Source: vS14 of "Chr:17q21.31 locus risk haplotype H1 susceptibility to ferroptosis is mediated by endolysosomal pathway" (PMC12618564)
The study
The authors compare human neurons carrying the two main haplotypes, H1 and H2, of the chr:17q21.31 (MAPT) locus. Neural progenitors derived from iPSCs of healthy donors are turned into neurons by inducible NGN2. Mild chronic oxidative stress is imposed by growing the cells for weeks in medium without antioxidants (AO).

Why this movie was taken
It is one of six live/dead recordings, three H1 lines and three H2 lines, all deprived of antioxidants. This one shows the H2 line uilk after 5 weeks without AO (-5wAO), at day 21 of neuronal maturation. Cells carry a LIVE/DEAD kit: green is calcein in the cell bodies and processes of live cells; orange-red marks nuclei of dead cells. It is a single view, recorded as tiled fields on a spinning disk confocal, with one frame about every 60 min. The printed clock runs from 0 to 22 h. Scale bar 100 µm.

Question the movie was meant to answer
Do neurons in this culture live or die over about a day, and when and where in the field does any change occur?

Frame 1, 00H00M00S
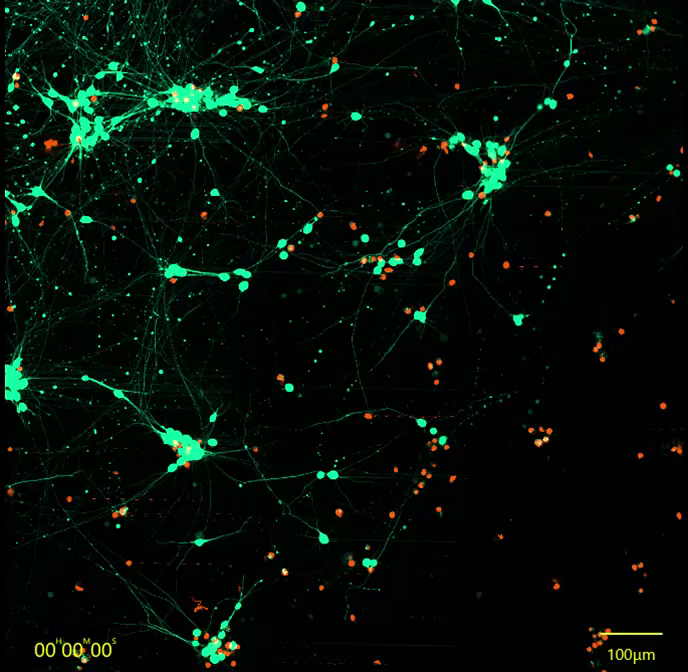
These are human neurons made from H2 progenitors by NGN2, a transcription factor that drives cells into a neuronal fate, and they have spent five weeks without antioxidants. Neurons respire heavily, so they normally rely on their own peroxide- and radical-scavenging enzymes, helped in standard media by added antioxidants; without that help, oxidative damage can build up in lipids, proteins and mitochondria. The kit reads two consequences: live cells cleave calcein-AM with esterases and retain the calcein behind an intact membrane, whereas the dead-cell dye reaches the nucleus once the membrane has failed.

At time zero the culture is mixed. Living somata gather in clusters joined by long, bundled neurites, and calcein fills many of these processes over hundreds of micrometres, so the surviving network is still sealed and metabolically active. Dead nuclei are already scattered throughout, some within clusters, and they predominate on the sparse side away from the dense network, where few live cells remain. Those deaths predate the recording, by an unknown interval. Nuclei carrying both signals in clusters may be dead cells lying over live ones, or cells just losing integrity. Many calcein puncta are probably neurite varicosities or fragments, possibly early degeneration. The coming hours will show whether the survivors hold.

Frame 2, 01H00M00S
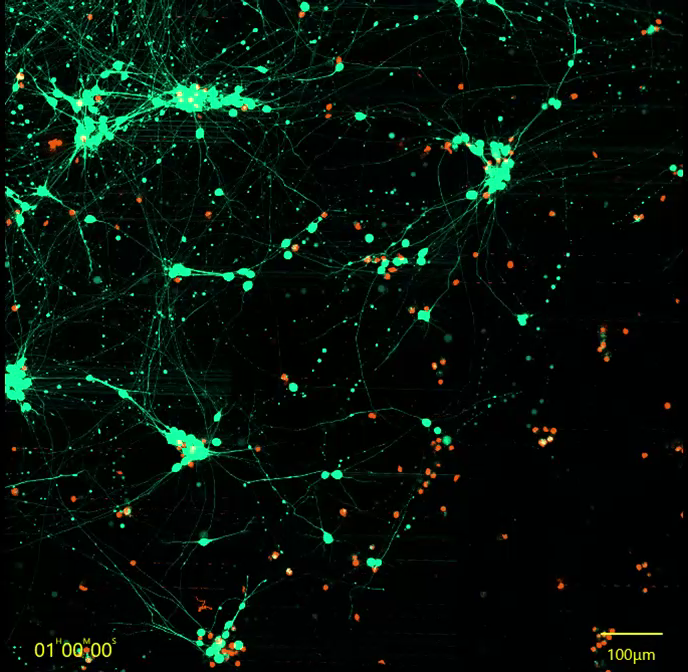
Over this first hour the network largely holds. The living somata keep their places in the clusters and nearly all keep their calcein, and the main neurite bundles between them stay connected, so membranes and cytoskeleton are intact in most survivors. Most dead nuclei were already stained at time zero, but death is under way at the sparse side: a pale cell beside the close pair in the lower network and another in a dead-cell group at the sparse edge, both faint ghosts at time zero, now have clearly stained nuclei. These cells had lost calcein before their nuclei stained. A fainter dead-dye signal at the lower edge of the large upper cluster is too weak to call a death yet. The whole field shifts together, which is stage drift rather than neuron migration.

Calcein has become somewhat brighter in neurites and small puncta across the network. Esterases in living cells are probably still converting dye, so this need not mean healthier cells or new growth. Beads also stand out more along some processes, notably the bundle below the small central cluster. They may be swelling varicosities, an early sign of axonal stress in other neurons, but brighter dye alone could reveal existing ones.

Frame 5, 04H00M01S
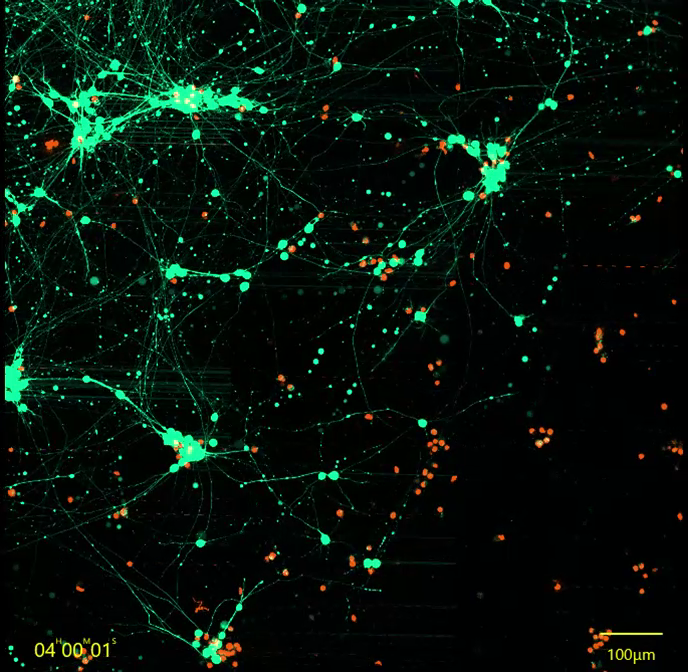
Neurons are now dying, mainly singly and at the sparse margin of the network. The isolated soma beside a dead nucleus in the central gap loses its calcein by 3 h and is dead-dye positive, and two somata at the end of the long lower neurite go the same way. Such a switch within an hour or two fits membrane failure, which releases calcein and admits the dye; it does not distinguish apoptosis from necrosis. The bottom cluster also loses live cells. The faint signal below the large upper cluster persists and strengthens, so it was probably a real death.

Neurites also deteriorate. Beads below the small central cluster enlarge hour by hour into round swellings, which brighter dye alone would not easily explain; failing ion balance or stalled transport could. In the lower network, a bipolar neuron rounds up as its long process disappears, yet its soma keeps calcein, so neurite loss precedes membrane failure there. The large clusters and main bundles persist, perhaps helped by mutual support.

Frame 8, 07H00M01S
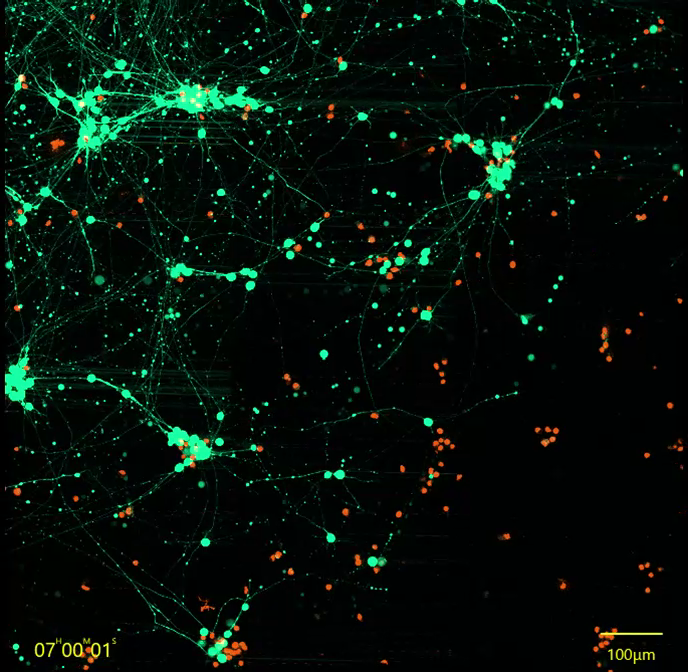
Neurite breakdown now outpaces soma death. Across the middle of the culture, strings of beads give way to fewer, larger calcein-filled spheres: below the central gap, two neighbouring swellings touch at 5 h and become one large sphere by 6 to 7 h, probably by fusion, while much of the string beside them fades. A fragment that keeps calcein must still be sealed, so these processes are rounding up before their membranes fail. Cytoskeletal collapse could do this, but the swelling may also be active: in injured mouse sympathetic axons, spheroids need Rho signalling and actin remodelling to form [PMC7508847].

A few more somata are failing. In the close pair beside dead nuclei in the lower network, one neuron pales by 6 h without clear dead-dye entry, and the neuron ending the long process below the right-hand cluster begins to dim. A soma under the large upper cluster dims from 4 h, is pale at 6 h and takes up the dye by 7 h, so calcein loss can precede detectable nuclear staining and dim cells may be dying rather than merely poorly loaded.

Dense packing does not fully protect: one soma inside the lower-left cluster, which a thick bundle ties to the left-edge cluster, also pales by 7 h. In the right-hand and left-edge clusters, somata look rounder and more separate, yet most remain live. The dense upper network largely holds.

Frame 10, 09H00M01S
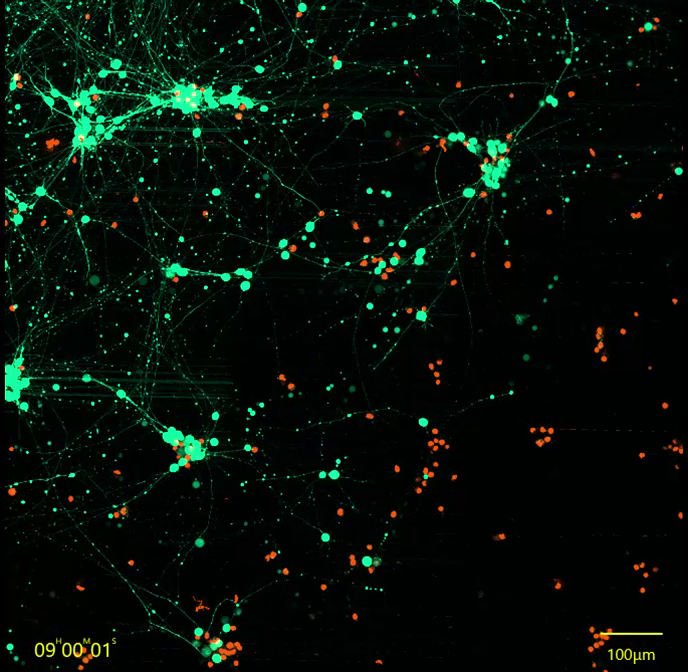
The sealed remnants of broken neurites are now failing. Most of the large calcein spheres on the bundle below the small central cluster pale by 8 h and are gone by 9 h, and the bright isolated sphere below the central gap disappears between 8 and 9 h, with no dead nucleus in its place. Membrane rupture would release the calcein, as when spheroids on injured mouse sympathetic axons burst [PMC7508847], although detachment could also explain an abrupt loss. A fragment without a nucleus cannot become dead-dye positive, so counts of dead nuclei understate how much of the network is being lost.

The neuron below the right-hand cluster fades to a ghost between 8 and 9 h, along with its thin process and the neighbouring swellings, so soma and neurite fail together there. The bipolar neuron that rounded up earlier now dims without visible dye entry, hours after its long process was lost, so there the neurite failed first and the soma leaks later. The bottom cluster loses more calcein.

The upper clusters and their thick bundles still retain dye. Loss is no longer confined to sparsely connected neurons, however: a soma in the arm of the right-hand cluster pales by 9 h, and the pale soma in the lower-left cluster keeps fading.

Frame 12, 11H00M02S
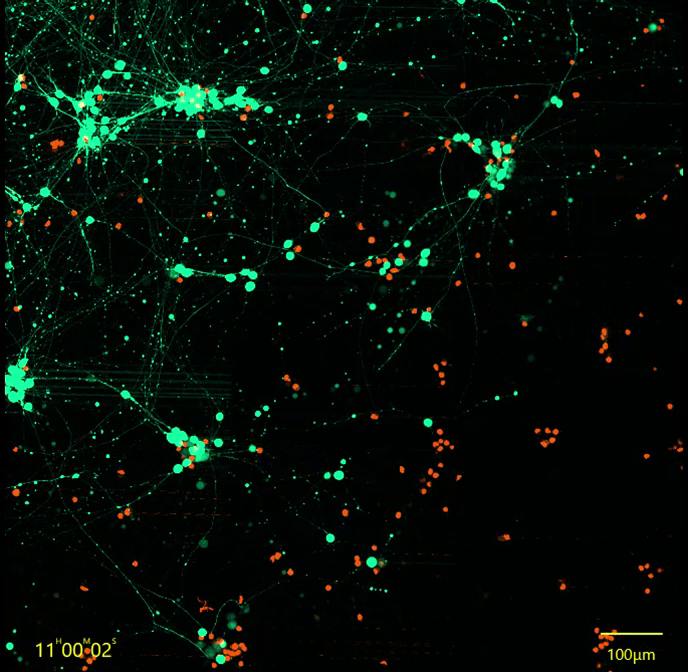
Membrane failure is now reaching the smaller clusters and connections, while the dense upper network holds. The ghost neuron below the right-hand cluster, which lost most of its calcein by 9 h, shows a dead-dye nucleus faintly at 10 h and clearly by 11 h. This supports leakage of small calcein before nuclear staining becomes detectable, here by about an hour, so that fading was death rather than mere dye loss.

Several more cells follow the same first step. The body on the process leaving the left-edge cluster dims by 10 h and is barely visible by 11 h, yet part of its process remains; a bright round body above the small central cluster pales after 10 h. Neither shows a new dead nucleus, so each could be an anucleate swelling or a soma in that lag. The bipolar neuron above the bottom cluster keeps fading, still without dye entry.

The right-hand cluster is thinning: several core somata pale and the area of strong calcein has fallen by more than a third since its 2 h peak. Another soma pales in the bottom cluster, and one at the edge of the lower-left cluster begins to. Clustering therefore delays loss at best. The thick upper bundles probably still have working mitochondria and ion pumps, though calcein cannot test this.

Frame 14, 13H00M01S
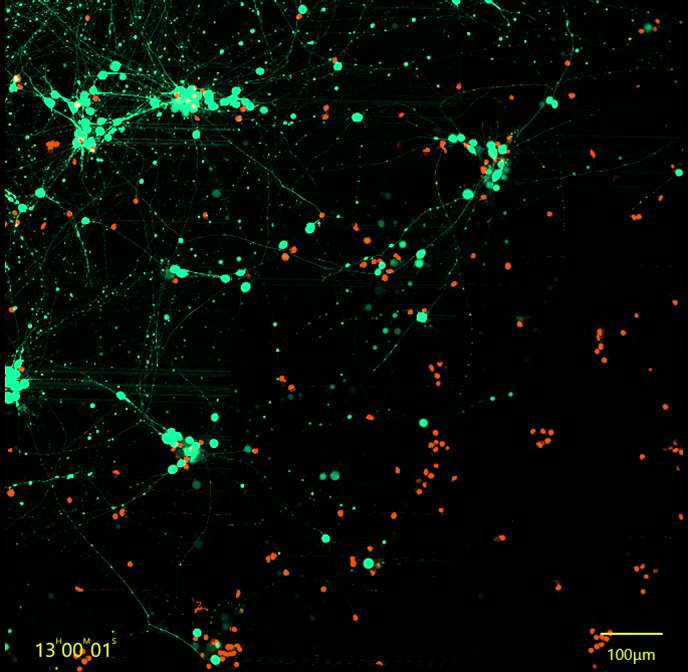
Somata are now dying inside the small chains and groups, and the margin of the dense upper network is no longer fully spared. One of the three somata at the far end of the small central cluster loses calcein by 12 h, and a faint dead-dye nucleus marks its place at 13 h, the same leak-then-stain order as the ghost neuron. In the pair just beyond it, one neuron switches between 12 and 13 h while its partner keeps its dye, so failure is set cell by cell. A dead nucleus also appears at the lower edge of the left upper cluster by 12 h.

The right-hand cluster gains a dead nucleus in its core by 12 h while several neighbours pale, so clustered neurons there are dying and not only leaking. A soma at the lower tip of the left-edge cluster loses its calcein abruptly between 12 and 13 h, and a neuron at the edge of the lower-left cluster is now pale. Between that cluster and the sparse side, one of two neighbouring neurons on a horizontal process dims sharply by 13 h. Nearby calcein fragments and beads vanish.

A roughly 250 µm neurite running from the right-hand cluster toward the sparse side is traceable at 12 h along a row of earlier beads and becomes continuous at 13 h, far too fast for growth; refocusing is likelier.

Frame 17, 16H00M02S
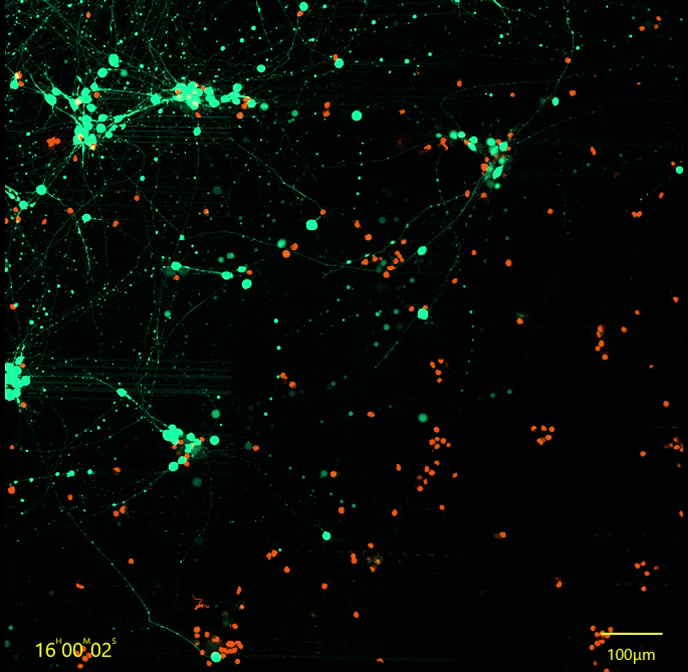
Death is now moving through the small groups and, for the first time, into the core of the dense upper network. At the lower edge of the right upper cluster's core, two somata pale at 14 h and are ghosts by 15 h; at its tapering end a dead nucleus appears by 15 h and a neighbouring soma pales. The soma that lost calcein at the tip of the left-edge cluster stains by 14 h, and one of the two neighbouring neurons that dimmed at 13 h is dead-dye positive by 15 h. Both support the idea that the loss was leakage from dying cells.

The large round soma below the right-hand cluster is replaced by a dead nucleus by 15 h, and one neuron of the pair on the process above that cluster loses calcein by 16 h. A bottom-cluster soma switches within one hour by 14 h, and three more dead nuclei appear in the central gap by 15 h.

Two other somata lose calcein abruptly between 14 and 15 h: the bright survivor of the close pair beside dead nuclei in the lower network, which has only a faint dead-dye signal at 16 h, and one at the near end of the small central cluster, which has none.

The lower-left neurite bundle breaks into separate beads. The left upper cluster and most of the right one keep their calcein; local survival support could explain this, but so could later failure of the same process.

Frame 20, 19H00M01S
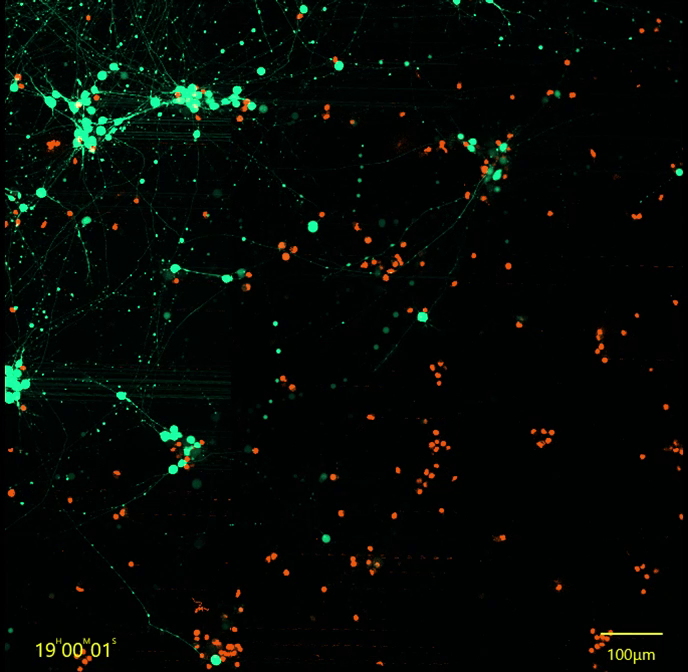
The remaining isolated neurons are dying one after another, and several now show the whole leak-then-stain sequence. The round soma at the far end of the small central cluster is bright at 17 h, pale at 18 h and dead-dye positive at 19 h. The partner that survived its neighbour's death at 13 h switches by 17 h. The solitary soma between the upper and right-hand clusters fades and shifts slightly at 17 h, and a small dead nucleus appears near its new place by 19 h. In the pair on the process above the right-hand cluster, the neuron that lost its calcein by 16 h is dead-dye positive by 18 h; its partner is still bright then and pales only by 19 h, while the process they sit on also loses calcein. Even touching neurons thus fail hours apart.

The largest lower-left beads remain bright at 17 h and pale together at 18 h, becoming ghosts by 19 h. Rupture is likely, because pale round outlines remain in place, which detachment would not leave.

The right-hand cluster has few bright somata left, and the lower-left cluster has lost much of its core. The solitary soma beside the lower-left cluster is also lost between 17 and 19 h. Most upper somata keep their calcein. Connectedness, distance from the sparse edge or lighter prior damage could each explain this; density alone cannot, because the right-hand cluster was dense too.

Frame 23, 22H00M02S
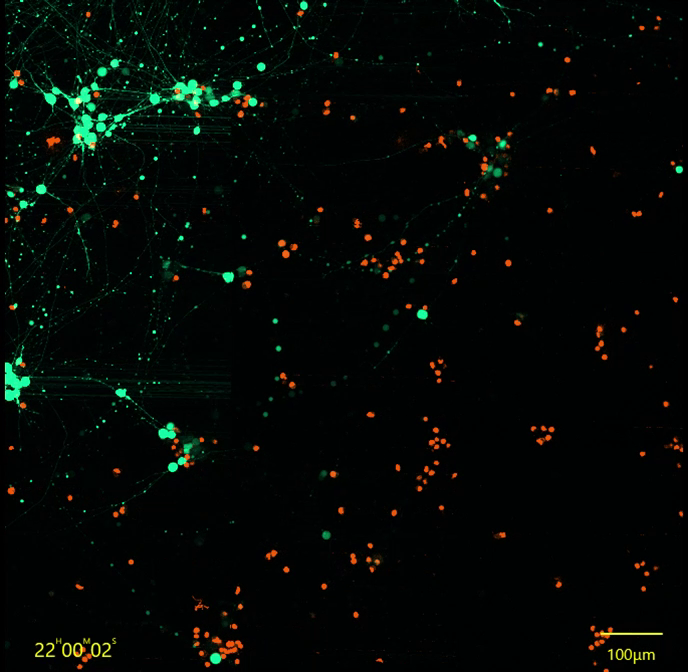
Membrane failure now penetrates deeper into the dense upper network. The core of the right upper cluster, already losing edge cells, loses more calcein-filled somata, most visibly between 20 and 21 h, and a faint dead nucleus is exposed within it by 21 to 22 h. The pale body at its tapering end gains a dead-dye nucleus by 21 h, again leak before stain. The left upper and left-edge clusters mostly keep calcein, although one left-edge soma becomes a ghost by 20 h.

Below the left upper cluster, a soma starts to pale at 19 h and is a ghost by 21 h; its own thin process is no longer visible, whereas a thicker process passing beside it, probably from another neuron, keeps calcein. In the small central chain, one of two joined neurons fades between 21 and 22 h and the link between them thins; its partner stays bright. The last large soma of the central gap is lost by 21 h. The long process to the bottom cluster beads by 20 h and is nearly gone by 22 h, yet a soma there persists, so neurite and soma can fail separately.

A round soma below the central gap, beside two dead nuclei and far from any dense group, is still bright at 22 h, so isolation does not doom every neuron.

Over 22 h, this H2 culture progressively loses neurons and connections, most completely toward the sparse side; this movie alone cannot isolate haplotype or antioxidant loss as the cause.

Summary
These H2 neurons, five weeks without antioxidants, probably carry accumulated oxidative damage, although the movie does not measure it. Living cells make and retain calcein; failed membranes lose it and let the dead-cell dye reach the nucleus. At 0 h, live clusters linked by neurites coexist with many dead nuclei, mostly on the sparse side. By 1 h two already pale cells stain, and by 4 h isolated neurons die and some neurites bead. From 4 to 9 h, beads become large sealed spheres, then some pale or vanish, and one neuron rounds up and loses its process hours before its soma leaks. From 7 to 13 h, somata also fail inside the lower-left, right-hand and bottom clusters. From 14 h, core somata of the right upper cluster fail too. By 22 h, the right-hand and bottom clusters are nearly emptied of live somata and most long connections are gone; the left upper and left-edge clusters mostly survive. No neuron visibly recovers, and no clear new outgrowth appears.

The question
Many neurons in this culture die over the day: the calcein-filled area peaks at 2–3 h and falls to about a third of that by 22 h, while countable dead nuclei rise from about 120 to about 180. Losses begin within the first hours among sparse neurons, reach clusters at 7–13 h and the right upper core at 14–15 h, and continue to the end. Strong calcein remaining at 22 h, relative to 4 h, is about half on the side of the upper-left network but about 14% in the middle and 7% on the sparse side. The movie answers clearly whether, when and where viability falls, but only partly how many cells die: somata overlap, and some faded cells never stain. Two sister recordings without antioxidants, one H1 and one H2, also lose most of their calcein over a similar time, so shared effects of imaging or dye loss are not excluded. Without antioxidant controls it cannot assign a cause.

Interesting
1. Some neurites bead, round into sealed spheres and then lose their contents, before or apart from their somata. In injured mouse sympathetic axons, spheroids grow by Rho and actin remodelling and then rupture, even without SARM1 [PMC7508847]; in mouse sensory axons, SARM1 activity leads through ATP loss and calcium influx to membrane failure [PMC8612704]. The order is fairly certain in some cells; the mechanism here is a guess. Calcium and mitochondrial imaging with Rho-kinase and SARM1 inhibition would test it.

2. Several neurons lose calcein one to several hours before nuclear staining (the neuron below the right-hand cluster, 9 then 10 h), others switch within one frame, and the bipolar neuron faded from 9 h yet never stained by 22 h. Membranes may first leak small molecules, or esterase activity and dye retention may fail earlier; an unstained ghost may have lost its nucleus from view. I am confident of these differences, not their cause. Faster imaging with differently sized dyes and annexin V or caspase reporters would help.

3. Survival follows position more clearly than density. The left upper and left-edge clusters keep about 65–75% of their strong calcein between 4 and 22 h, but the equally packed right-hand cluster keeps about 4%, and one isolated neuron survives. Trophic links to the larger network, peroxide clearance, lighter prior damage or local conditions could explain this. The pattern is clear in this one field; protection is uncertain. Controlled plating density, conditioned medium and redox sensors, with imaging-dose controls, would separate these.

